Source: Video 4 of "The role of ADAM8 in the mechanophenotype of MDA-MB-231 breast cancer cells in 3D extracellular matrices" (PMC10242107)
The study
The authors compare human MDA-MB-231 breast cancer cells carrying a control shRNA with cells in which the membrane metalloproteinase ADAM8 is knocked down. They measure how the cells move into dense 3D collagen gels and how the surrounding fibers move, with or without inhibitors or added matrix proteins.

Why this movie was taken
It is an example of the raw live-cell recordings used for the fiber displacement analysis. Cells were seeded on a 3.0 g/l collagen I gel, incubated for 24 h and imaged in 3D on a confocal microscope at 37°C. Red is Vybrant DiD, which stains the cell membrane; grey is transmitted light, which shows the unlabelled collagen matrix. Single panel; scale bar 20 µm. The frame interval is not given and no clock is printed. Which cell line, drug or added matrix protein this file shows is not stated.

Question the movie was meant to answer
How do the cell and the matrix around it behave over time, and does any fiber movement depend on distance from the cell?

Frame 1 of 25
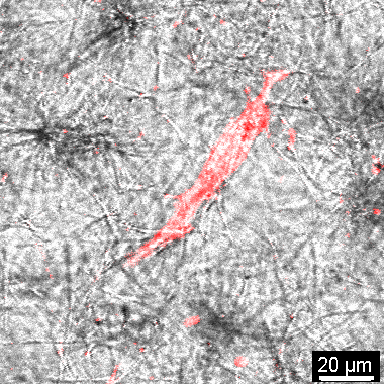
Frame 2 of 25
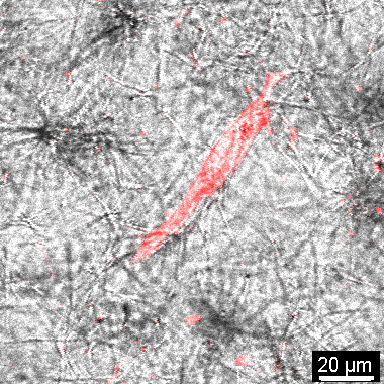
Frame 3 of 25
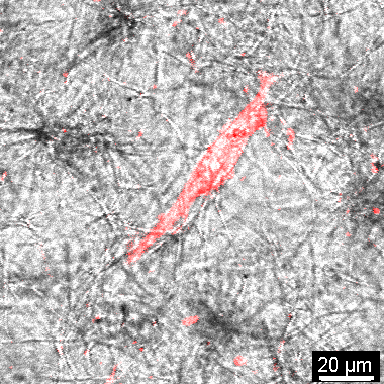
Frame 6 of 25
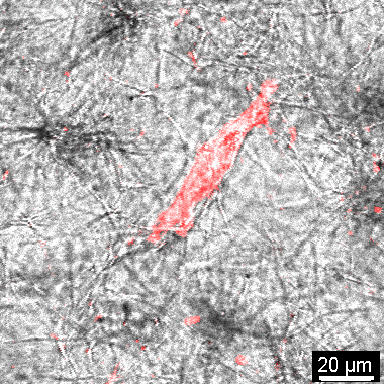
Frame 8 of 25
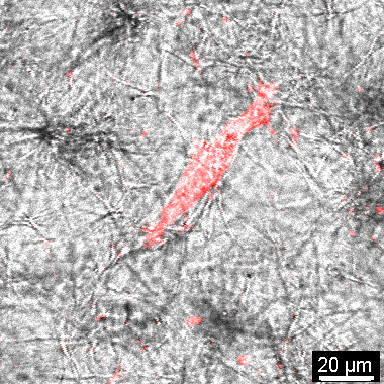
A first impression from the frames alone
The cell body travels forward while the probable leading end retracts and stalls. Seen: the dense patch moves toward the tapered end from the first frames, including frames 3-6 when that end withdraws 9-10 µm. It covers about 20 µm by frame 20, against about 11 µm net for either end, then largely stalls. Internal cargo therefore moves relative to both ends. Inference: the patch may mark perinuclear endomembrane carrying internalised DiD, and the motion may be nuclear or organelle transport that runs ahead of stable front formation. The usual order is protrusion first and body second.

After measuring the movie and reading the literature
Dark clump advances while cell's front tip retracts
In one breast cancer cell in a collagen gel, an unidentified dark clump near the rear moved about 20-24 µm forward, partly while the front tip was pulling back, and most of the cell's area shifted forward only after a new front process had appeared.

What could not be tested comes first. The movie has no nuclear or organelle label, no stated plane or projection and one withdrawal event, so the clump's identity, any mechanism, and a front outside the plane stay open. The count is one cell.

The cell is an ADAM8-knockdown MDA-MB-231 cell in fibronectin-collagen, filmed for 120 min. The red overlay clips in about 80% of cell pixels, so 'dense DiD' largely means 'dark in grey'. Transmitted light gives independent evidence: after each pixel's time-median is subtracted, one dark clump moves from 25 µm to 45 µm along the cell axis by frame 18 and to about 50 µm by frame 20, where it merges with the rear edge of the body, then stops. Fixed texture outside the cell shows a median movement of zero.

The lower tip withdraws 9-10 µm, nearly all between frames 3 and 4. A faint process regains the old length by frames 10-12 and ends 8-10 µm ahead; the rear tip gains about 12 µm. The clump thus gains on both ends, and its distance from the rear tip grows from 25 to 36 µm. That part of the first reading stands.

The wider claim, that the body ran ahead of the front, is weak. The whole-area centroid stays at 43-46 µm to frame 13 and reaches 58 µm by frame 20, after the new process appears; the rear shoulder moves mainly in frames 13-19. The order is not clean, however: the wide part of the body had shifted about 7 µm, and the rear tip about 7 µm, before the new front was established. The clump's timing also depends on method. Grey shows a burst and a pause; red shows steady motion with no pause. Shortening of the cell accounts for part of the early motion, leaving 2.5-8 µm unexplained.

I favour ordinary stepwise migration (about 65%), with transport ahead of the front possible (about 15%).

Among three other movies, none shows forward clump motion during a large front withdrawal; SV3 shows it during two recessions of about 3 µm, near noise; in SV2 the dense spot stays still while the front recedes. The source material I read analyses fibre displacement and invasion only; Figures 2, 4 and 5 were judged by caption. Mass moving within a 3D-migrating cancer cell while protrusions retract is already reported. This is a modest single example of a known kind.

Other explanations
1. Nucleus or endomembrane transport running ahead of front formation (first reader), about 15%. For: growth of the clump-rear distance; steady motion by the red tracker while the front is absent; small SV3 recessions. Against: whole-area centroid does not move until after the new process; by the grey tracker the clump pauses in f5-10; SV2 dense spot does not move; no label.
2. Front left the focal plane or became too thin rather than retracting; contributes with about 25% probability (overlaps the main account). For: faint red at 85-94 µm in f5-13; 3D stacks were recorded and the file does not say slice or projection. Against: broad process shortens 9-10 µm in one interval. Cannot be tested in this file.
3. Display artefact only, under 5% for the moving clump: it moves in grey itself after removal of static texture. True for fixed bright spots, for example at about 52-55 µm.
4. Object swap or surface fold at the rear edge of the body after f17-18, about 30% for the late part. Would cut the distance to about 20 µm. A fold throughout cannot be excluded without 3D.
5. Drift: excluded by registration and the background median of 0.

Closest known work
Nearest opened: PMC6089916, HT1080 fibrosarcoma cells in 3D collagen by label-free phase imaging. Same: cell mass moves inside a spindle cell while protrusions extend and retract; cycles of rear retraction. Differs: other cell line; no single clump followed against both tips in the passages read. What is left as new: one MDA-MB-231 ADAM8-KD cell in which a clump is followed through one front withdrawal.
PMC6158345 (opened), review: nuclear movement in 3D is a separate active step; cites fibroblasts moving the nucleus forward without trailing-edge release. Differs: labelled nucleus, no front withdrawal.
PMC3522601 (opened), Schwann cells: nucleus travels along a bipolar cell; induced front collapse strongly slows the soma. Differs: 2D culture; here clump motion overlaps front withdrawal.
PMC6863396 (opened): rear retraction in 3D matrix as a fast separate step.
PMC5216963 (opened): nuclear translocation and myosin IIB in MDA-MB-231, endpoint assays. PMC7552489 (opened): MDA-MB-231 nucleus leads through 8 µm filter pores.
PMC7380942, PMC9110550, PMC11338266: search listing only.

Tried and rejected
Red density as dye measure: rejected, the overlay clips. Red tracker alone: result depends on window and smoothing; with weak smoothing the red path jumps to 62 µm. Raw grey tracker: captured by fixed texture near 27 µm, replaced by median-subtracted grey. Velocity lag between clump and tip: too few points. Faint-inclusive front in a check: picks up background specks. Pure proportional shortening: does not explain all the clump motion. Burst-and-pause timing: not kept as a finding, since grey and red trackers disagree.

